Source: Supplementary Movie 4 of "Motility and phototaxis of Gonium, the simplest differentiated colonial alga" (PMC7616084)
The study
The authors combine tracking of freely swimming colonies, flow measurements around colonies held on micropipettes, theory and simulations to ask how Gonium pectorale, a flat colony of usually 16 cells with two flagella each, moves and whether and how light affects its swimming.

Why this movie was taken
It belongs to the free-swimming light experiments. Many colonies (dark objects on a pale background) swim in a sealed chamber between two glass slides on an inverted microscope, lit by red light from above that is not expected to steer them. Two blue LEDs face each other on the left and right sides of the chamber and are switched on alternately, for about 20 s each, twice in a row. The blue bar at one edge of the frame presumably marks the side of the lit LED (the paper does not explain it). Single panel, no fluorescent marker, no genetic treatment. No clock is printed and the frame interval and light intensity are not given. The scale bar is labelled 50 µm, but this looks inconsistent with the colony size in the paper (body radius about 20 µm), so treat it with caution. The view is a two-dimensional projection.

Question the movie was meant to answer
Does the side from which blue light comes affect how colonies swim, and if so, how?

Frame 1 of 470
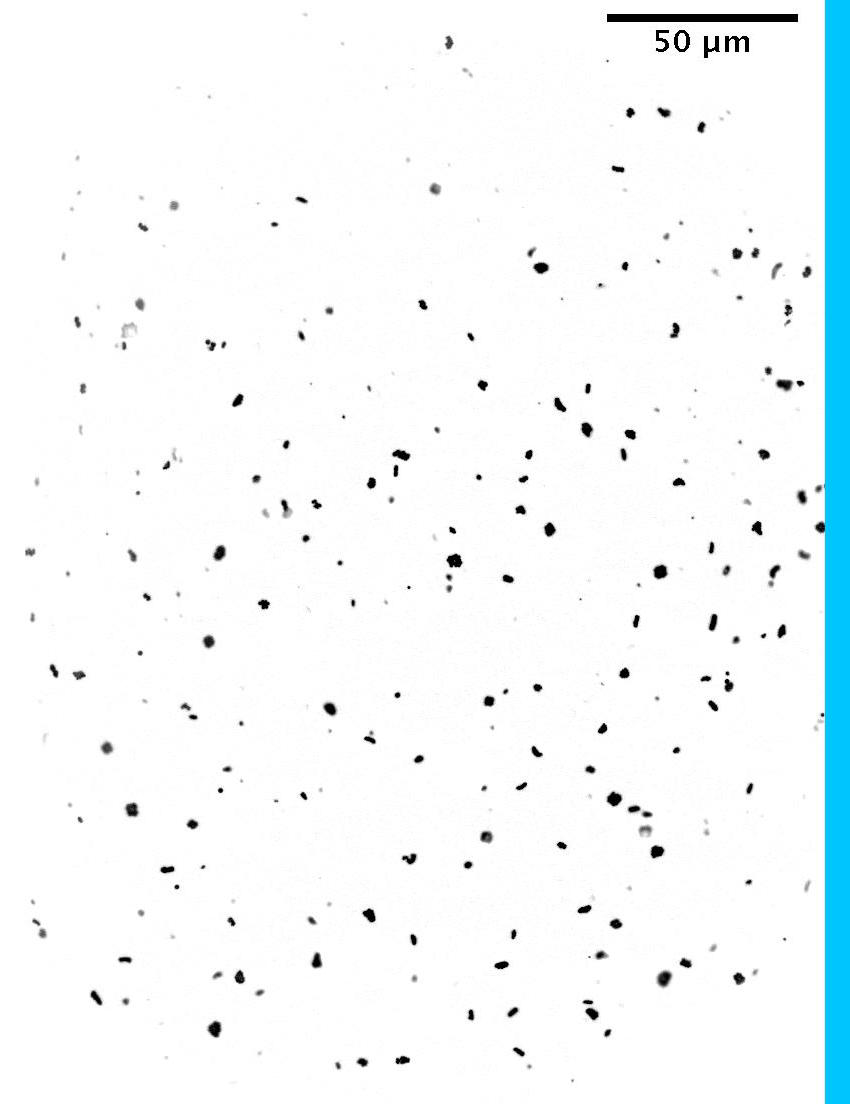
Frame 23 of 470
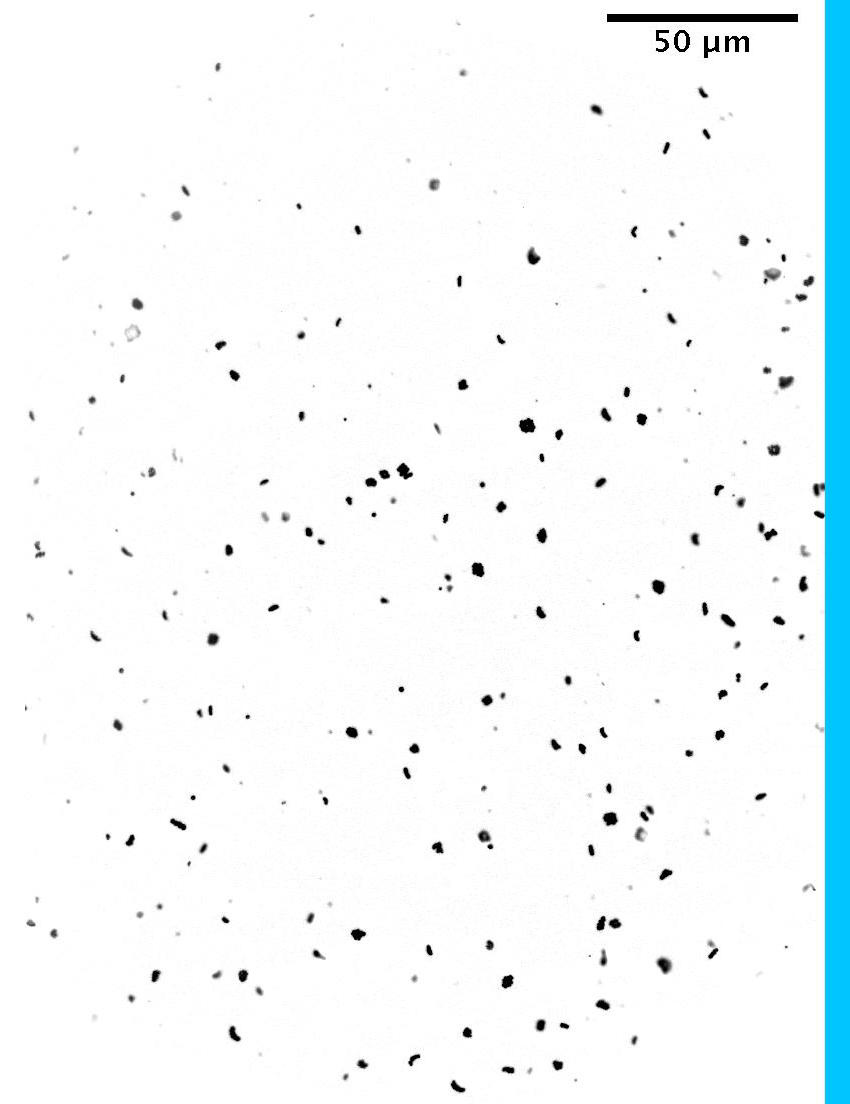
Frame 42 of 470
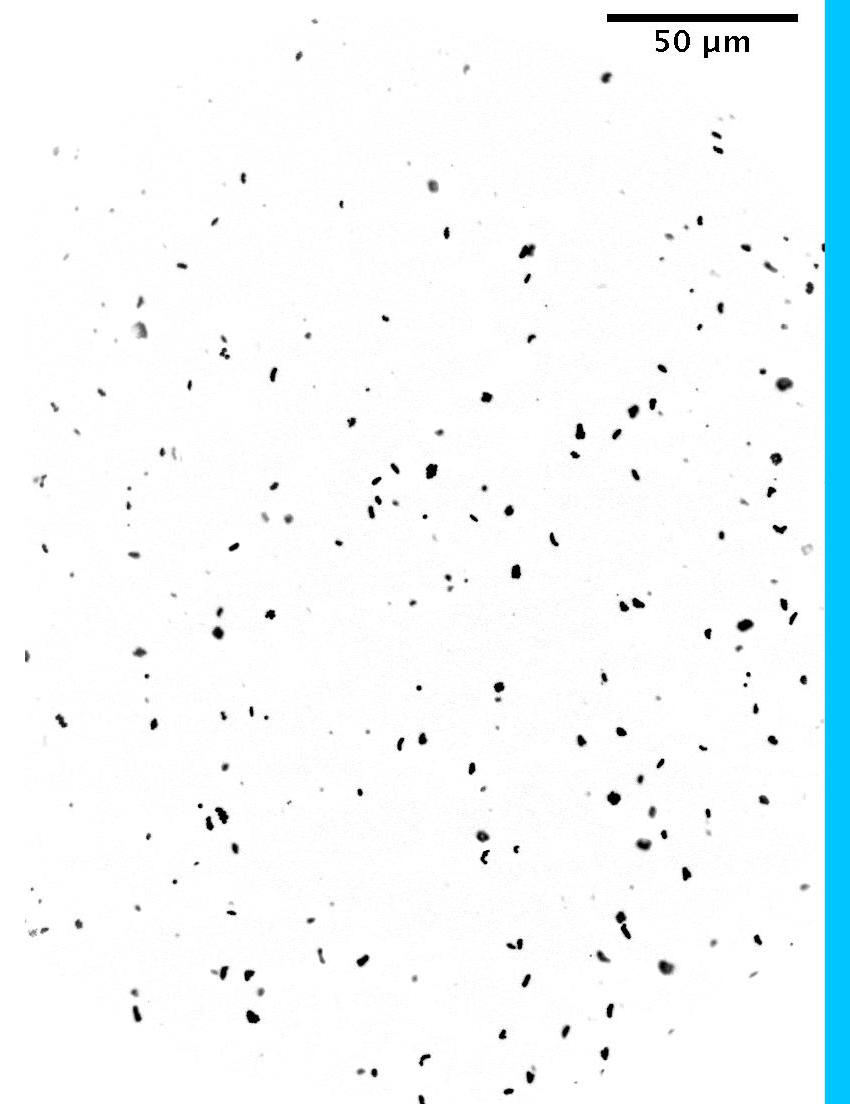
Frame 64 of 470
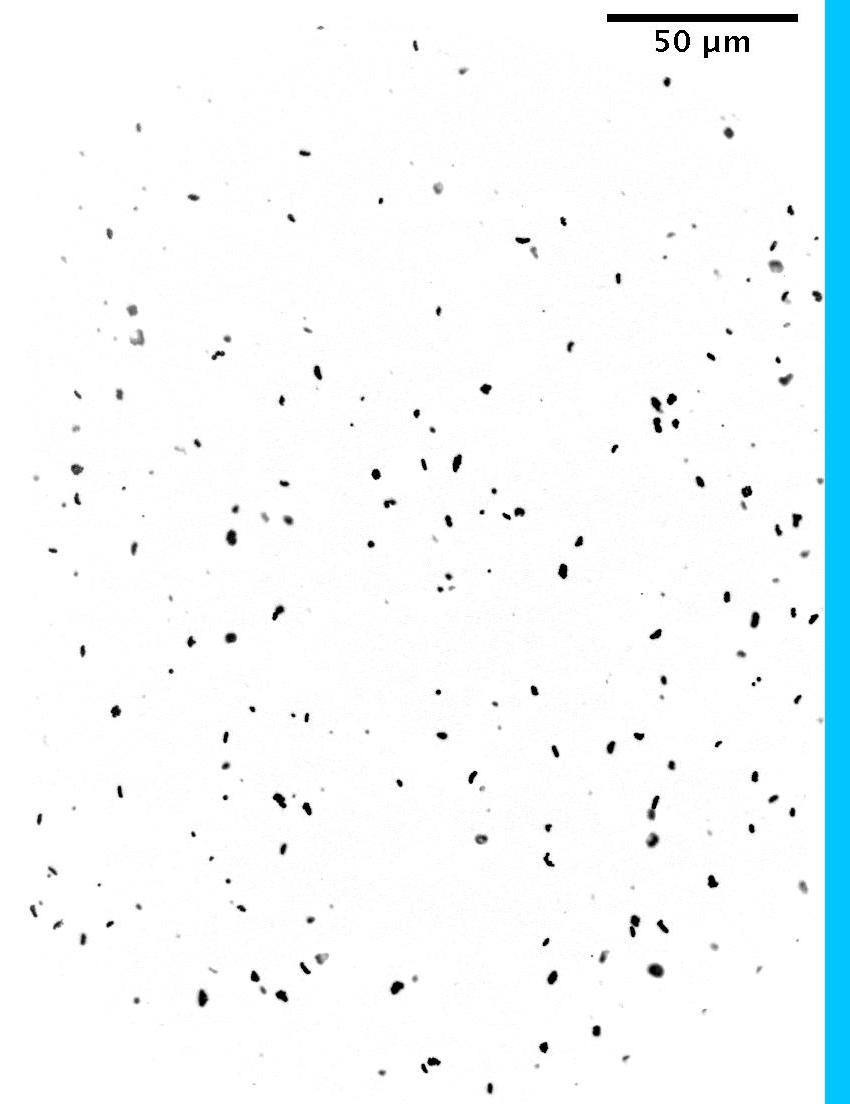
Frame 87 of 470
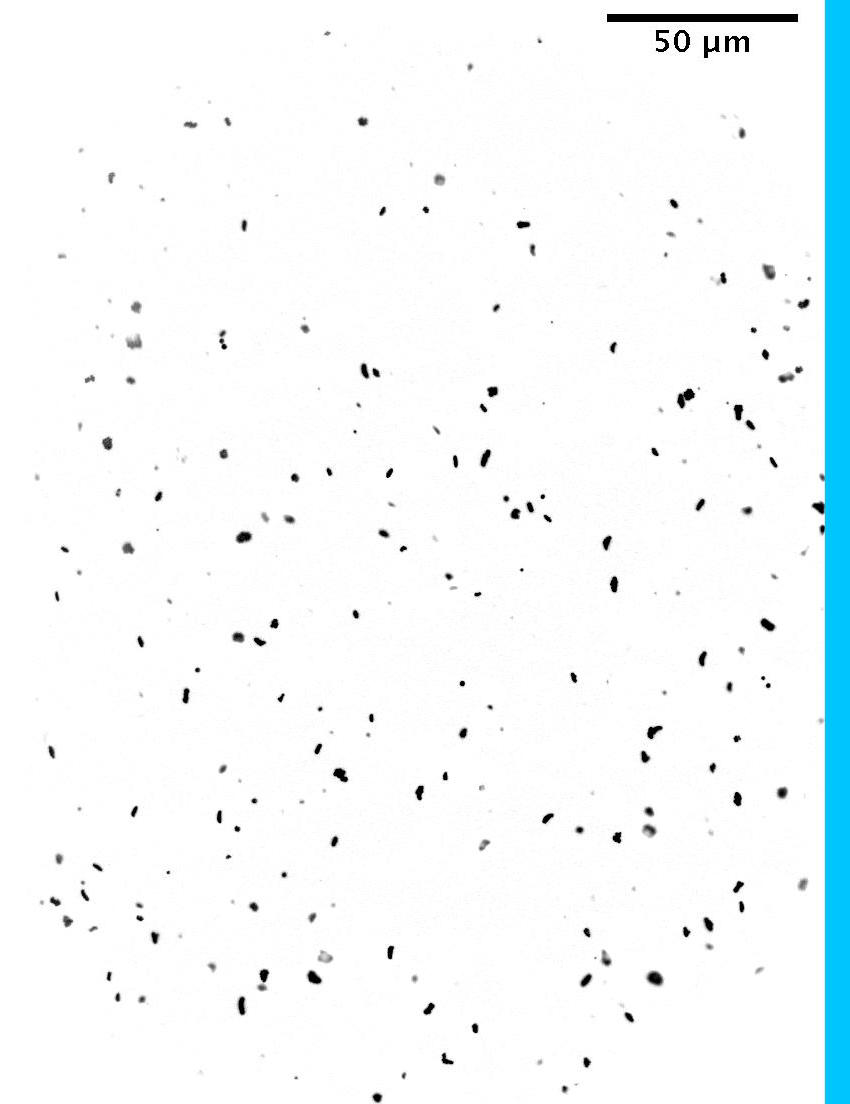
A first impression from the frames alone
Slow round bodies keep going toward the old light long after the colonies reverse, then follow later switches. Seen: in the sampled frames two compact dots that never show a rod or plate profile creep right from the start at a fraction of the pace of neighbouring colonies. They keep going right well after the first switch (colony paths bend at about 124). The lower one halts at about 193-215 and moves left by about 220. The upper one turns left only after about 220, drifting sideways on the way. Both turn right again at about 263-273, close to the population's second reversal. On the third switch the upper dot turns left at about 376-389, but the lower one only at about 416-429. Inference: these may be single cells or very small colonies with weak, delayed phototaxis, so the late reversal could be a separate response class and not just stragglers. Established background: Gonium rim cells are arranged to work as part of a plate, so an isolated cell might steer poorly. Main alternative: debris carried by a slow flow that changes direction. Their different speeds and turning times argue against a uniform flow but not a non-uniform one. The notes did not follow these bodies. Identity between sampled frames is inferred.

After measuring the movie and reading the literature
Two slow round bodies turn late toward light
Two of two small, slow, always-round bodies among the Gonium colonies kept going toward the old light long after the first switch, but at the next switch both turned promptly, so they look like slow swimmers in a broad spread of turning times and not a proven separate class.

The controls that would settle this, beads or dead cells in the same chamber and high magnification, do not exist here, and the test for a separate class failed at two of three switches. What follows is limited to two bodies, with six comparable ones counted at the first switch.

When the blue light changes side, most Gonium colonies swing round quickly. Two small round bodies kept going the old way after the first switch: two of two. The bar changes side at frames 126, 254 and 371. The lower body held its speed for forty frames and reversed only at 201, then at 266 and 419. The upper slowed, slid sideways and turned left at 219, right at 257 and left at about 370, at or before the third switch. Its motion along the beam is weak and crosses zero eleven times, so its timings are soft. Both stay round and constant in size, with short track gaps when a colony passes.

Drifting debris is unlikely. Most still objects nearby moved less than 0.1 pixel per frame while these mostly moved 0.5 to 1.1, and the lower one moved against its swimming neighbours. Both change focus. In Movie 2, without blue light, 22 of 38 small compact track pieces moved, in differing directions; 15 were static. Two things weaken this: the lower body nearly stops at two turns, and still objects may be stuck to glass.

A separate class of responder is not shown. Six round bodies took 3 to 96 frames at the first switch, four of them over 60. They lagged all colonies (median 66 against 15, one-sided, uncorrected p = 0.014) but not clearly slow colonies (p = 0.08), and not significantly at switch 2 or 3. Both named bodies turned promptly at the second switch. Seven of 77 colonies also took over 60 frames or never turned. Slower colonies turned later at switches 1 and 3, not clearly at 2. Waviness did not relate to delay as the paper's model predicts. Smallness is not the explanation in the few tiny dots and small rods available. A third round body moved right under left light.

The nearest paper I opened is the source itself: broad turning times, slow turns in dim light or for smooth swimmers, slow paths in Fig. 6a. I opened Figs 2, 3, 6, 7 and most of the Appendix, not Figs 11-12. Searches gave no match. If the bar means 500 rather than 50 µm, the bodies are about 14 µm wide. Seen: late, slow paths. Untested: identity and cause.

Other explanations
Debris in a non-uniform flow (0.08): against, near-still neighbours, and the lower dot moving opposite to swimmers within 80 px (+1.06 vs mean -1.32). For: near-halts at turns; many still objects may be stuck to glass, so they are imperfect tracers, and no bead control exists.
Identity swap (0.03): against, near-continuous tracks with constant size and roundness.
Distinct class of delayed responders (0.1): for, 4 of 6 round bodies took 64-96 frames at switch 1 (one faint, slow). Against, the other two took 3 and 42; p=0.014 vs all colonies is one-sided, uncorrected, and on a criterion chosen after seeing the dots; vs slow colonies p=0.08; at switch 2 p=0.12/0.40 and at switch 3 p=0.35/0.68.
Wandering with weak or no phototaxis, timing partly chance (0.14 as sole cause, mainly for the upper dot): 11 zero crossings and a third reversal at or before the switch.
Out-of-plane travel hiding part of a turn (contributor, not exclusive): the lower dot is blurred at about 105-190 and after about 420, but its rightward speed held to about 165.

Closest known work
Nearest, opened: PMC7616084 (source). Same movie and organism; broad turnover times, slower for smooth paths or dim light. Left as new: only the description of two round, sub-colony-sized bodies that turned late at switch 1 and promptly at switch 2.
PMC7616094 (opened at passages): single Chlamydomonas cells align in about 2 s, so an isolated volvocine cell need not steer slowly; no slow responders in mixed culture in the passages read.
PMC5471259 (opened at passages): long-time phototaxis and response acclimation in Chlamydomonas; no such delayed reversal in the passages read.
PMC9008917 (opened, keyword search for single cells: no match).
PMC7619487 (abstract only): two-beam choice, not delay after switching.

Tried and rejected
Passive advection: nearby still objects do not share the motion. Smallness as cause: tiny dots (n 1-2 per switch) took 8-16 frames and small rods (n 4-5) had medians of 3-10, while colonies over 90 px had longer medians at switch 1 (34-46). Roundness as class marker: separates at switch 1 only, not significantly from slow colonies. Relative waviness as cause in colonies: rho 0.10, 0.14, 0.26 (last p 0.03), opposite in sign to the paper's model; a crude proxy for pitch angle. U-turn arcs as proof of steering: weakened, because the lower body nearly halts at two turns. Choosing dots from whole-track tables missed both because their tracks were split; they were found by an appearance filter.

